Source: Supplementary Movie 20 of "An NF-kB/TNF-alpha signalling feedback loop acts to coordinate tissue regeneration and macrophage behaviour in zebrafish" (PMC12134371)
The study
The authors cut the tailfin of living, anaesthetised zebrafish larvae behind the notochord, film macrophages for about 4 h, and test what NF-kB and TNF-alpha signalling do in macrophage behaviour and fin regrowth.

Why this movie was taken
By file number and supplementary list, it shows a larva injected at the one-cell stage with Cas9 protein and guide RNAs against tnfrsf1b (TNF receptor 1B), then treated with 2.5 mM BMS-345541, an IKK2 inhibitor that blocks NF-kB signalling. Companion movies show uninjected and untreated larvae. Macrophages are red, most likely mCherry from fms:gal4; UAS:NfsB-mCherry; no other channel is shown. Single panel; the clock (hours:minutes) runs from 00:00 to 04:02 over 23 frames, about 11 min apart. Scale bar 50 µm. Unsure: the list calls the cells magenta and puts the injury at the bottom, but the frames are red and the wound is not marked, so genotype, treatment and orientation are not certain.

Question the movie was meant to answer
How do macrophages move after a tailfin cut when tnfrsf1b is mutated and NF-kB is inhibited: how fast, and how directly?

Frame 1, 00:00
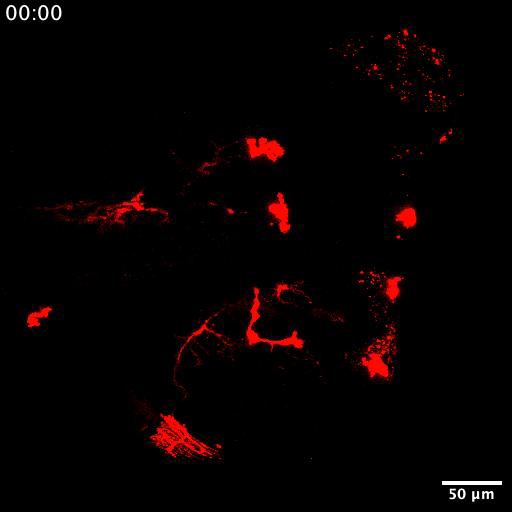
Macrophages patrol the larval tailfin, a thin epidermal fold supported by collagen-like actinotrichia and mesenchymal cells. Cutting the fin releases damage cues that draw macrophages in, to clear debris and to secrete TNF-alpha, which through TNF receptor 1 helps the regrowth tissue proliferate (PMC5596562). Hydrogen peroxide and ATP are the best-known cues, but in larval fins macrophage recruitment needed calcium release from internal stores, not peroxide or extracellular ATP, and an NF-kB inhibitor lowered macrophage activation without changing recruitment (PMC8032883). If the listed treatment is right, this larva lacks function of the second receptor gene, tnfrsf1b, and has IKK2 blocked, so the film tests whether macrophages still migrate quickly and directly.

At the start, roughly seven bright, mCherry-filled cells are probably macrophages, already differing in shape. One is stretched into an L with two long arms, over 80 µm along its length, as if probing or squeezing through tissue in two directions, whereas most others are compact or lobed. Three compact cells form a loose row beside scattered fluorescent specks, possibly cell debris or label taken up by other cells; this could be the wound margin, though it is unmarked. The thin, branched cells and the striated fan are probably not macrophages: fms drivers also label xanthophores, and the fan's parallel ribs suggest a cell lying along actinotrichia. A single frame cannot show speed or direction.

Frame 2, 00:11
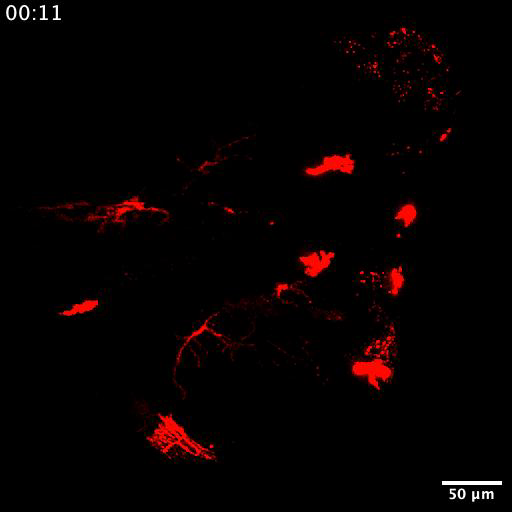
At least two macrophages are crawling fast toward the row of compact cells, so motility is not abolished if the listed mutation and inhibitor are in effect. The uppermost cell has moved about 55 µm in 11 minutes, roughly 5 µm/min, with a broad front and narrow tail. That polarity fits actin-driven protrusion ahead and myosin contraction behind. The macrophage farthest from the row has advanced about 35 µm and lengthened along its path.

The L-shaped macrophage and the compact cell near it have both left their places, while a single lobed cell has appeared between them and the row. The simplest reading is that the compact cell crawled there, about 50 µm or 4.6 µm/min, and that the L-shaped cell drew itself along its row-pointing arm into the lowest row cell, whose area has grown by about half on the side facing the fin. The L-shaped cell could instead have rounded up into the lobed cell, or left the imaged depth, so identities remain unproven.

The row cells reshape but barely travel, as if retained there. Movement toward them strengthens the guess that they mark the wound margin. The branched cells and striated fan stay put, supporting a non-macrophage identity.

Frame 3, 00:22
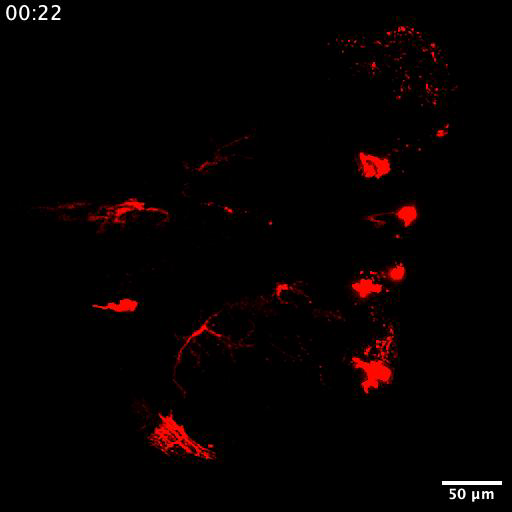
Three macrophages keep crawling toward the row, which points to a shared attractive cue and suggests that migration stays directed if the listed mutation and inhibitor are in effect. The lobed macrophage advances about 47 µm (roughly 4 µm/min) and arrives beside a row cell, overlapping the debris-like specks; the frames cannot tell whether it is engulfing them. The uppermost macrophage covers about 36 µm, less than before, and trades its front-and-tail shape for a broad body with a dark gap, either a space between folded lobes or an unlabelled vacuole. The farthest macrophage moves another 32 µm or so along nearly the same line, its bulky front trailing a thin tail that probably remains until contraction retracts it.

The row macrophages stay but remain active: one rounds up, the lowest puts out new lobes, and another now has a thin forked process reaching about 25 µm back into the fin, possibly probing for contacts. The gathering strengthens the inference that the row lies at the wound.

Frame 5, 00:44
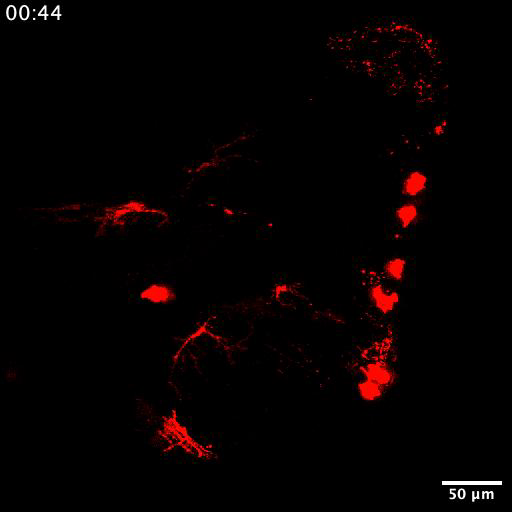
The macrophages are switching from travel to retention at the probable wound margin. The uppermost cell covers another 36 µm or so by 00:33, joins the row, then shifts only about 5 µm and rounds up. Such a stop is expected where the attractant peaks or adhesion increases, though a tissue edge could also block it.

The farthest macrophage still advances toward the row, but slows from about 3 to 1.5 µm/min as its tail retracts and its body becomes compact. It may be pausing to repolarise, sensing a weaker cue or meeting denser tissue; one cell cannot show that the listed treatment slows migration.

The lobed macrophage creeps in and curves around an unlabelled gap facing its neighbour, possibly a phagocytic cup, yet the specks behind it remain. The forked process is gone at 00:33, when several dim, separate patches lie fin-ward of the two upper row cells, and these too are gone by 00:44. They may be remnants of the process or parts of cells caught out of depth by brief tissue movement, so the process lasted minutes at most and contact through it is unproven. The lowest cell now forms two rounded bodies, favouring two abutting macrophages, though a bilobed cell remains possible.

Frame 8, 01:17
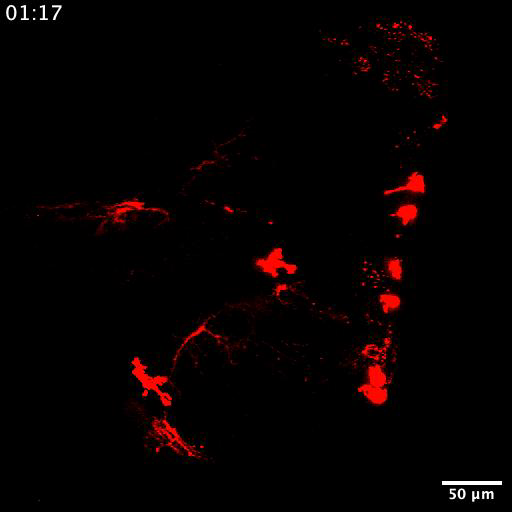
The farthest macrophage has re-accelerated, so its slowing was a pause rather than lost motility. It creeps about 15 µm by 00:55, then 26 µm, then about 60 µm in the last 11 minutes (roughly 5.5 µm/min), still heading for the row. Its smooth, spindle-like body becomes lobed as it speeds up, probably because several actin-driven protrusions compete while one direction still wins.

A second macrophage enters the fin from the trunk side, perhaps the faint spot seen there at 00:44. It keeps 3–3.5 µm/min with many blunt branches. Its body now slants toward the striated fan and touches the tip of the branched cell, but its centre has veered only about 15° from its earlier course, so it is still closing on the row while its front tests the tissue to one side. Recruitment thus continues in this larva.

The striated fan does not move, but it narrows toward its central ribs and has lost about 40% of its area since 00:00, more than the other stationary cells. Its cell may be withdrawing edges from between the fin's fibres or sinking out of the imaged depth.

Row macrophages remain retained but active. The uppermost sends a process of about 20 µm back into the fin, growing from a stub at 01:06. The lobed cell's gap closes without a visible enclosed vacuole, leaving the phagocytic-cup idea unproven.

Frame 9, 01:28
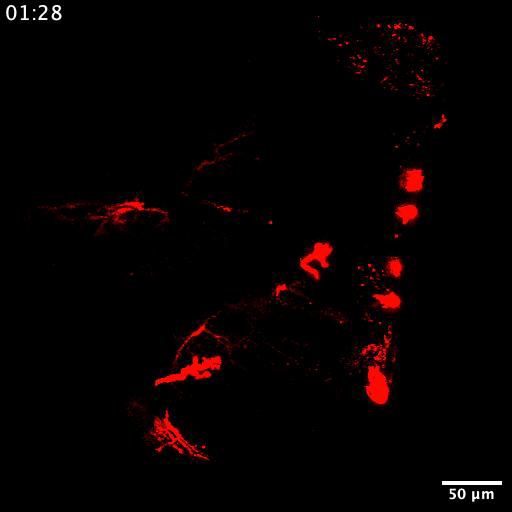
The second macrophage has repolarised and passed between the branched cell and the striated fan, so these did not stop it. Its long axis has swung by about 65° and now points toward the row, yet its centre moves roughly 36 µm (about 3.3 µm/min) on a course only about 30° from the last one. The front therefore searches widely while the cell body keeps a nearly straight line. Its many-branched body becomes a lobed front with one narrow tail, as expected when protrusions facing an attractant win and contraction pulls in the rear.

The leading macrophage also covers about 35 µm, down from 60, with a bent arm hanging off the rear flank of a broad front.

In the row, the uppermost cell has withdrawn its process and rounded up, so that extension was transient probing rather than departure. The lowest cell's two bodies now form one smooth oval, making a single bilobed macrophage more plausible than my earlier note suggested.

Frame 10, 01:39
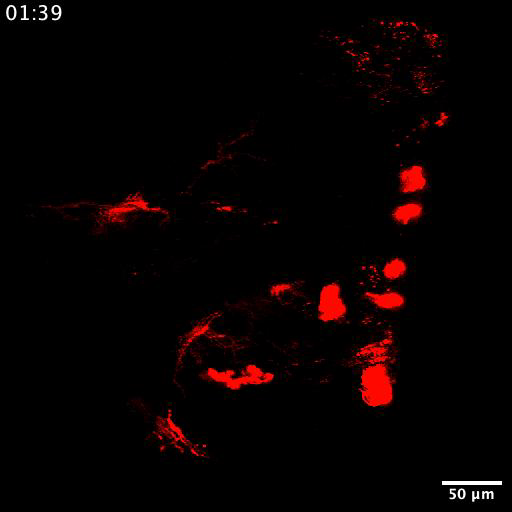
The leading macrophage has changed course while keeping its speed, so motility and directness are separating in this cell. After holding an almost straight line, it turns by about 75–80° and covers about 38 µm (roughly 3.4 µm/min), mostly alongside the row, closing only about 12 µm of the gap. It moves to the side where its bent arm pointed at 01:28, so that arm was probably a new leading protrusion rather than a tail. It may be following a local cue, perhaps from a different row cell, or skirting tissue; one turn cannot be assigned to the listed mutation or inhibitor.

The second macrophage clears the branched cell and keeps heading for the row, covering about 40 µm (roughly 3.6 µm/min). Front and rear advance together, so contraction is keeping pace with protrusion.

Row macrophages remain retained. Nearly every cell, including stationary ones, looks larger and streaked along the fin in this frame, so tissue moved during imaging; the leading cell's solid, unbranched outline and the broad lowest row cell cannot be read as rounding up or spreading.

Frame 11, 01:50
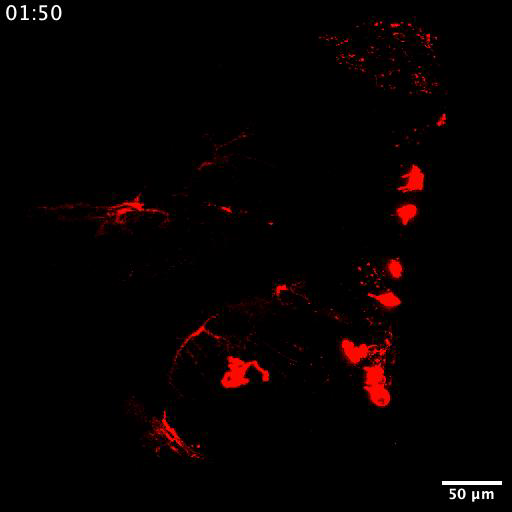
The leading macrophage keeps moving fast and is reaching the lowest row cell. It covers about 43 µm (roughly 4 µm/min), mainly along the row but closing about 19 µm of the gap. Its compact body opens into two blunt lobes, one touching the specks beside that cell, so a local cue from debris or the resident macrophage is plausible.

The second macrophage pauses. Its rear draws in about 13 µm while its front gains no ground, leaving a bulky body and a thin, bent arm toward the row. Contraction is probably outpacing protrusion, or the tip is anchored and probing. Speed thus varies between cells under one treatment, so one pause cannot be assigned to it.

The lowest row cell again shows two stacked bodies, one with a small unlabelled spot, perhaps a vacuole; this reopens the two-macrophage reading I had downgraded. The uppermost row macrophage puts out short spikes back into the fin while staying in place, so retention still does not mean inactivity.

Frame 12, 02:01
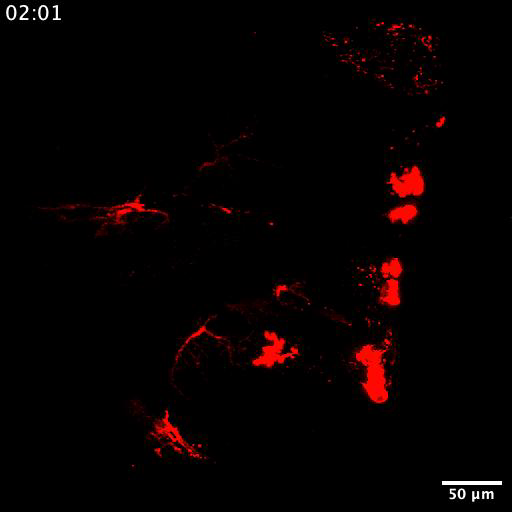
The second macrophage has resumed crawling, so its pause was a brief step in the migration cycle. Its centre moves about 33 µm (roughly 3 µm/min) and its rear now lies near the former bend of the thin arm. The arm was therefore probably an anchored leading protrusion into which the body contracted. Several blunt lobes now spread, one toward the row and one sideways, suggesting that protrusions compete again before one wins.

The leading macrophage slows to about 1.4 µm/min as it reaches the lowest row cell, much like earlier arrivals. Their signals now run together, from contact or overlap; fusion cannot be concluded. It covers part of the specks, but uptake is not shown.

In the row, the uppermost macrophage shows thick lobes facing the fin in place of its spikes. All four upper row cells look larger at once, by about 20–80%, so brief movement of the fin edge probably exaggerates this spreading. A middle cell withdraws its fin-directed process and elongates toward its newly lobed neighbour, leaving a narrow gap. Retention still goes with local reshaping, whether driven by shared cues or contact.

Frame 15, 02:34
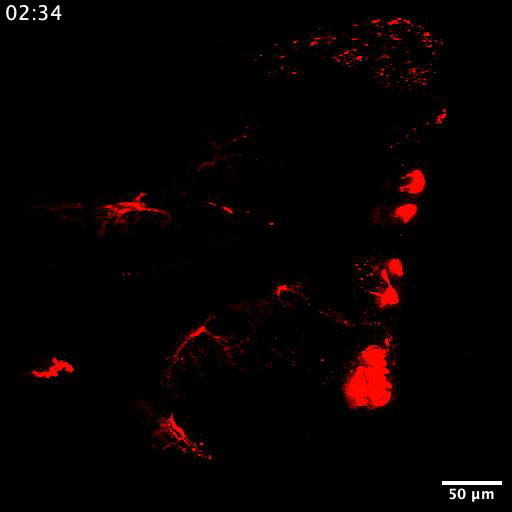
The probable wound margin is still drawing in and holding macrophages. The second macrophage covers about 40 µm by 02:12 (roughly 3.7 µm/min) and joins the lowest cluster by 02:23. Up to 02:12 its centre has followed a nearly straight course, with net displacement about 95% of path length, despite its swinging body and one pause, so wide probing did not cost it directness. The merged, saturated signal hides individual borders, so crowding or overlap is likelier than proven fusion. The cluster's broad, rounded outline at 02:34 is partly unreliable, because dim offset patches beside the upper row cells and an abruptly widened speckled patch show that the fin edge moved during that frame.

A third macrophage, about 35 µm long and lobed, enters from the trunk side at 02:34; a spot at the field edge at 02:23 was probably its front. Recruitment thus continues beyond two and a half hours, although its heading is not yet established.

The uppermost row macrophage is a compact crescent again by 02:12–02:34, so any spreading was temporary. A middle one makes a fin-directed spike that persists from 02:23, then a club-shaped process of about 14 µm toward its neighbour, probably probing for contact. The nearby specks remain, so clearance is still not evident.

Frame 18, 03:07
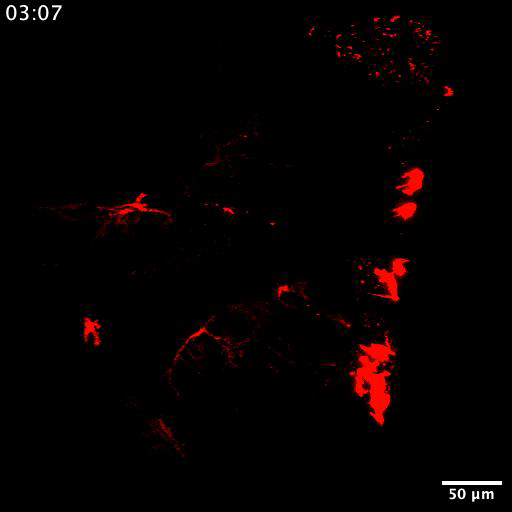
The third macrophage is moving through the fin but is much less direct than earlier recruits. It gains about 21–24 µm by 02:45, fades and lies roughly 17 µm back by 02:56, then reappears about 33 µm onward with short, blunt arms. It nets about 45 µm in 33 minutes (1.4 µm/min), only about 30 µm of it toward the row. Over the same frames the striated fan, until now thinning slowly, abruptly loses about three quarters of its signal and its ribs blur, while the branched cells nearer the tail axis dim only slightly. That part of the fin probably tilted or sank out of the imaged depth, though reporter loss or retraction by the fan cell is possible, and it makes the macrophage's backward step uncertain. A weaker late cue or search-like wandering could also explain the path; one cell cannot implicate the treatment.

The lowest cluster lengthens from about 52 to 70 µm along the probable margin by 02:45, growing a pointed end and side arm. Dark gaps then open, favouring overlapping macrophages over fusion. A thin bridge to the middle cells at 02:45 is gone by 02:56, so contact, if made, was brief.

The middle macrophage turns its club-shaped process into broad lobes that meet its neighbour, but keeps its fin-directed spike. Specks persist beside it, so clearance remains unproven.

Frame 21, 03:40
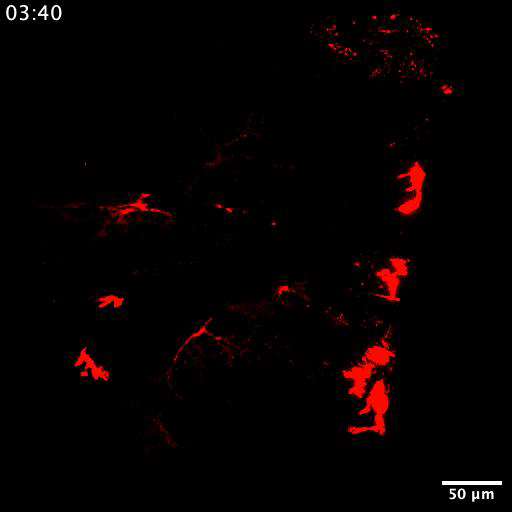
Macrophage recruitment continues past three hours, but the late arrivals do not sustain their advance. The third macrophage takes two steps of about 12–15 µm and then one of about 5 µm (roughly 1.3 falling to 0.5 µm/min), and more of that is sideways than toward the row. A fourth enters from the trunk side at 03:18 with two arms, advances about 30 µm toward the row by 03:29 (close to 3 µm/min), then slows to about 1 µm/min. Both keep changing their blunt branches, so protrusion continues without a lasting dominant front. A fading wound cue is one explanation and weak polarisation under the listed inhibitor another; this larva alone cannot separate them.

The striated fan is now almost gone, at about 5% of its starting signal, while the other branched cells persist. Its loss is therefore local to that cell or that part of the fin, not general fading of the label.

At the probable margin, the lowest cluster separates into distinct bodies, further supporting overlapping macrophages over fusion. One shifts slightly back into the fin, and the lowest sends an arm about 28 µm along the same direction. The two upper row macrophages become joined by a bridge at 03:40, from contact or overlap. They stay in place, so retention persists alongside active reshaping.

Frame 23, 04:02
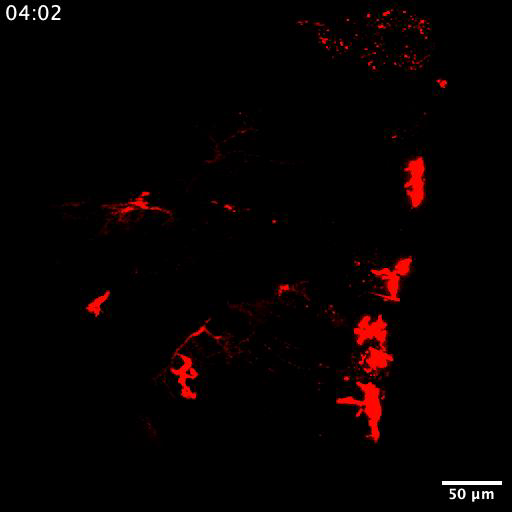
The late slowing was not a lasting loss of motility: one late recruit now crawls about 45 µm and then 39 µm per 11 minutes (roughly 4 µm/min), matching early arrivals. Its path bends, yet about 77 µm of 84 µm is net progress toward the row. It ends looped against the branched cell, perhaps steering around it. The other drifts about 11 µm back toward the trunk, so a uniformly fading cue or drug effect, as I suggested earlier, explains the pair poorly.

At the probable margin, one lower macrophage climbs about 40 µm past its rounded neighbour, so retention permits movement along the row. That neighbour's edge turns speckled, possibly from blebbing, fragmentation or nearby debris. The lowest swaps one fin-directed arm for another. The upper pair separates by 03:51, then closes up again, favouring renewed contact or overlap over fusion.

Directed migration persists, but any treatment effect requires the companion movies.

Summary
Macrophages crawl through the fin, probably by pushing out an actin-rich front and contracting the rear, steered by wound signals. Three macrophages already sat in a row, probably the wound margin, at 00:00. By 00:22–00:33 nearby cells had joined them, moving about 3–5 µm/min before rounding up. The macrophage starting farthest from the row took longer, pausing around 00:44, re-accelerating to about 5.5 µm/min by 01:17, turning alongside the row at 01:39 and reaching its lower end around 02:01. A second recruit swung its body past the branched cell but kept a nearly straight course, joining by 02:23. Later entrants behaved differently: one wandered and drifted back toward the trunk, while another slowed and then resumed at about 4 µm/min by 04:02; neither reached the row.

Macrophages at the row mostly stayed but kept extending and withdrawing processes. The lower cluster merged optically at 02:34 and later separated, so it was probably overlapping cells. No row cell clearly left, and phagocytosis was never shown. The striated, non-macrophage fan thinned from the start and had nearly vanished by 03:40.

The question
The movie answers partly. If genotype and treatment are as listed, loss of tnfrsf1b plus IKK2 inhibition does not abolish macrophage migration. Crawling cells typically cover 3–5 µm/min, with pauses near or below 1 µm/min, and average roughly 3 µm/min along their paths including pauses. That is close to the 3.5 µm/min reported for macrophages after tail-fin cutting in other larvae (PMC6550045), and another NF-kB inhibitor likewise left macrophage recruitment unchanged (PMC8032883). The farthest early recruit nets about 240 µm between 00:00 and 01:39, roughly 2.5 µm/min. Directness, as net displacement over path length, is high for most travellers: about 0.95 for the uppermost early cell, the second recruit and the fourth entrant, and 0.99 for the farthest cell until its turn at 01:28, then 0.82 overall by 01:50. The third entrant manages only about 0.6. Whether speed or directness is raised, lowered or rescued cannot be told from this larva. In the uninjected, tnfrsf1b-only and inhibitor-only companion movies macrophages also gather at the same end of the tail, but one crowded larva per condition cannot rank them. Few cells, an unmarked wound and 11-minute intervals, which hide short turns and inflate straightness, limit these estimates.

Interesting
1. The middle pair and lower cluster in the row change from smooth, compact bodies (mostly 00:44–01:39) to elongated, branched ones from about 02:45 to 04:02, while the upper pair stays fairly compact. This could be an activation change: zebrafish macrophages of the inflammatory type are generally less elongated and branched, and the share of rounded ones at a small fin wound falls from about 68% at 2 h to 48% at 12 h (PMC6550045). It could also be crowding or spreading on the wound edge. The shape change is fairly certain, its meaning is not. Test: measure circularity alongside a tnfa reporter in all treatment groups.

2. A bright speck beside the upper row moves about 45 µm away from it over four hours, nearly half of that between 02:45 and 03:07, and the neighbouring speckled patch shifts about 20 µm in a broadly similar direction, while branched cells farther into the fin move 4 µm or less. Epidermis at the margin may be spreading or contracting, although larval growth or tissue drift is possible. Confidence is moderate. Test: film labelled epidermal membranes and subtract tissue motion from macrophage tracks.

3. The striated fan loses over half its area by 02:34, most of its remaining signal by 02:56 and over 95% of its starting signal by 03:40, while another stationary cell keeps about three quarters. Its cell could be withdrawing from the fin's fibres, or that edge of the fin could be sinking out of the imaged depth; the sudden blurring and the third macrophage's fading at 02:56 favour depth for the final step. The loss is certain, its cause is not. Test: image a deeper stack with actinotrichia and xanthophores labelled separately.

